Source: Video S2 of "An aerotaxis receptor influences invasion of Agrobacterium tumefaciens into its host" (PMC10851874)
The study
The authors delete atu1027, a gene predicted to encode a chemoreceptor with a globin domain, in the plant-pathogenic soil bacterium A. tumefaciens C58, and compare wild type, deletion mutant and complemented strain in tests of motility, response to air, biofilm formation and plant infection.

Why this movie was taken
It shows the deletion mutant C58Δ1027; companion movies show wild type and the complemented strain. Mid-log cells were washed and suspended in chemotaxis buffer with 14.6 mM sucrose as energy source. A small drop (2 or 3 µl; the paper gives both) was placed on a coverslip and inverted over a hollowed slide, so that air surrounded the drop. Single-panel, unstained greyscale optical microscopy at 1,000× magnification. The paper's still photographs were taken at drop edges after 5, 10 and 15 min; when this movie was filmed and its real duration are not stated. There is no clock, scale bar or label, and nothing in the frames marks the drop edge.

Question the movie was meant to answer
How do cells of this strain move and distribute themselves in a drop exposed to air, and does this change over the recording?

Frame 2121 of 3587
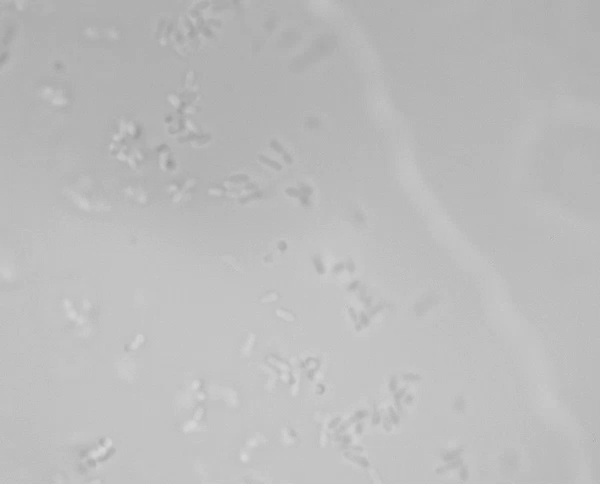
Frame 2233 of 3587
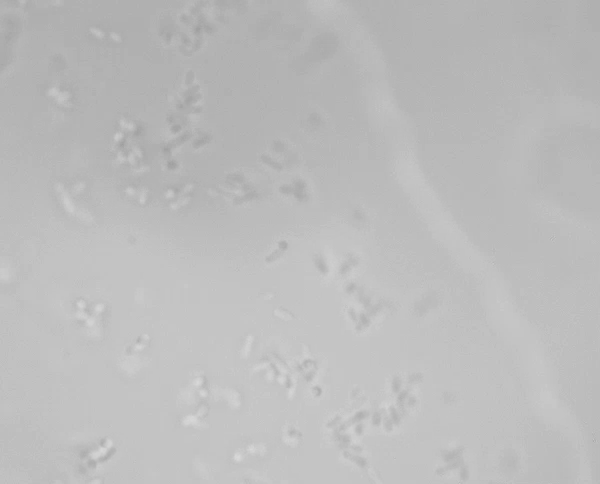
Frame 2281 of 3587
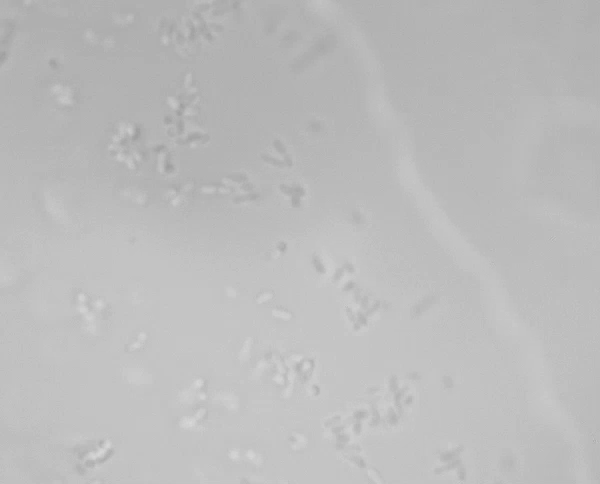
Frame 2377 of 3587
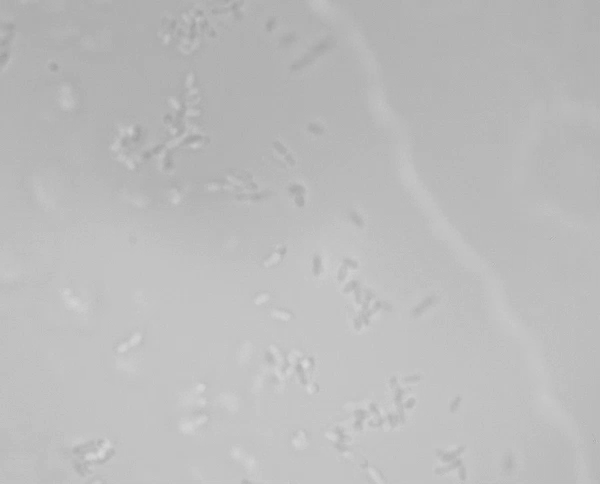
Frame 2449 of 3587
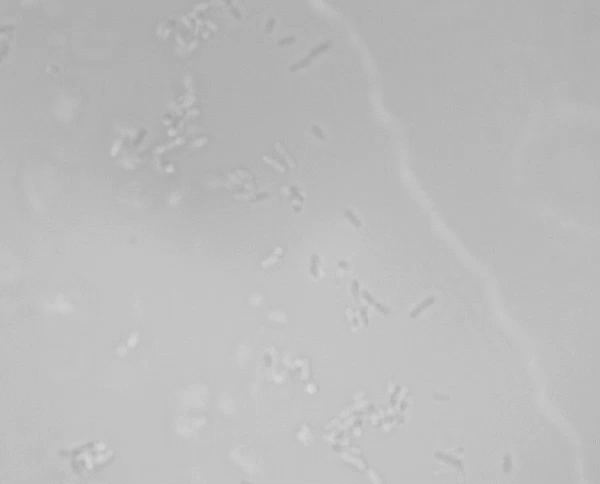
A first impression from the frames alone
The cells lie on a tilted sheet, so the tethered cells may sit at or near the drop's air surface. Seen: the focus changes cut the population in order of distance from the band. Near frame 2253 the inner groups (Y-shaped group, V-shaped clump, isolated clump) sharpen while near-band rods and the band blur. By 2449 the band and near-band rods are sharp and most inner groups are blurred. Known: cells on a flat, level coverslip would mostly focus together, while a hanging drop's air surface slopes near its edge. Inference: many cells may lie on or just under the sloping air-liquid surface. Lateral distance to the band would then be a poor measure of distance to air, and trapping at the interface could explain pivoting without swimming. Note 15 raised the slope but not this consequence. A tilted coverslip or cells spread along the wedge would look similar.

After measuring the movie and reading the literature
Cells focus by distance from drop edge
When the microscope is refocused near the edge of a hanging drop, bacterial cells and clumps sharpen in order of their distance from the edge, so they lie at graded depths, but the movie cannot show whether they sit on the drop's air surface.

What cannot be tested comes first: the file has no depth scale and nothing marks the glass or the air surface. It can show relative depth only.

The movie shows the deletion mutant at the edge of a hanging drop, with a pale band resembling the drop edge in the paper's Fig. 5. Between frames 2233 and 2449 the focus was changed: the band broadened from about 25 to 32 pixels, then narrowed to 14, with brightness almost constant.

The first reader's observation holds. Cells sharpen in order of distance from the band: correlation -0.78 over 31 objects. All 5 objects nearest the band are sharpest when the band is sharp; 13 of 17 beyond 180 pixels are sharpest when the band is most blurred or close to it. The gradient runs perpendicular to the band. A rod near the band and a fixed mark behave as controls should.

One sheet is too simple. A motionless clump far from the band and rods at the left edge focus with cells much nearer the band. Beyond 180 pixels, 3 of 3 still objects focus nearer the band's plane, and 8 of 9 mobile objects focus far from it. This suggests two surfaces meeting at the edge, still cells nearer the glass and drifting clumps nearer the air surface. I give it about 40%, because the evidence is thin. Without those two still objects the link between stillness and depth, allowing for distance, disappears (partial 0.14, p=0.47), and the slopes of still and mobile areas do not differ. Four of 4 tracked clumps stay on one side of focus, but one varies widely. Clumps spread through a liquid wedge, or a tilted coverslip, remain open.

The first interpretation therefore splits. Graded depth is seen. That the cells lie on the air surface, or that trapping makes them pivot, is untested, and the few motionless far cells speak against it for themselves.

Neither companion movie has a focus sweep. In wild type moving material turns bright inward; in the complemented strain it does not.

The passages and figures of the paper that I read do not discuss focus or depth. E. coli clumps rafting at the air surface of a similar 2 ul drop are already described. What remains new is modest: in this one drop, depth changes with distance from the edge, so a single-plane photograph there may mix cells at different distances from air. A z-stack with both surfaces located would decide.

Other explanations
1. Cells and clumps spread through a liquid wedge that thickens inward (about 30%). For: same order; mobile tiles at 180-340 px span several steps (25,0,3,10,1,8,0,3,0,0); one tracked group varies widely in contrast. Against: all 4 tracked groups keep one side of focus, weak evidence. Not excluded.
2. Tilted coverslip or stage with cells mostly on glass (about 20%). For: same order; still tiles without the two exceptions slope as steeply as mobile ones. Against: the isolated clump and left-edge rods, 2 objects, focus like cells much nearer the band. In the companions still dark rods show no width trend (rho -0.13, n=64; 0.10, n=34), but the same width measure also shows none in the main movie (rho -0.14, 0.10), so it is insensitive and does not count.
3. The first reader's wording for the motionless cells, that they are at the air surface (about 5%). Against: 3 of 3 still objects beyond 180 px are not at the deepest steps; few objects.
4. Field curvature, compression or clump-thickness contrast (about 5%). Against: the gradient follows the band normal, and single rods as well as clumps sharpen in turn.

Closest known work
Nearest opened: PMC5822344 (passages). E. coli in a 2 ul drop on a coverslip over a cavity slide; microcolonies move as rigid rafts trapped at the air-liquid interface, more common there than at glass. Same: drop geometry, clumps at the air surface. Differs: they observed the air surface on purpose, held the drop reversed to limit gravity and measured circular tracks. Left as new: only a focus-ordered depth gradient at an A. tumefaciens drop edge and its bearing on a single-plane aerotaxis count; interface location is not shown here.
PMC9648850 (opened, passages): Caulobacter partitions to air-liquid interfaces through its holdfast; pellicles over days, no drop edge.
Abstracts only: PMC3794946 ciliates trapped at the water-air interface; PMC7568532 Caulobacter rosettes rolling near a solid surface; PMC4018554 Agrobacterium attachment.

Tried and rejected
Different focus slopes for still and mobile tiles looked decisive (-0.47 against -1.97 steps per 100 px), but bootstrap and removal of one clump abolished it; the object-level repeat also fails without two objects. Static-rod width trends proved insensitive. Region registration was unreliable at large defocus and is used only for the fixed mark. Companion tile bright fraction against mobility was uninformative. The left-edge track jumped to a neighbour late in the run and is discarded. In a check a band-adjacent rod scored as mobile (-0.49, 0.06), probably compression noise on a blurred rod, so mobility scores near the band are imperfect. A check failed on a syntax error.

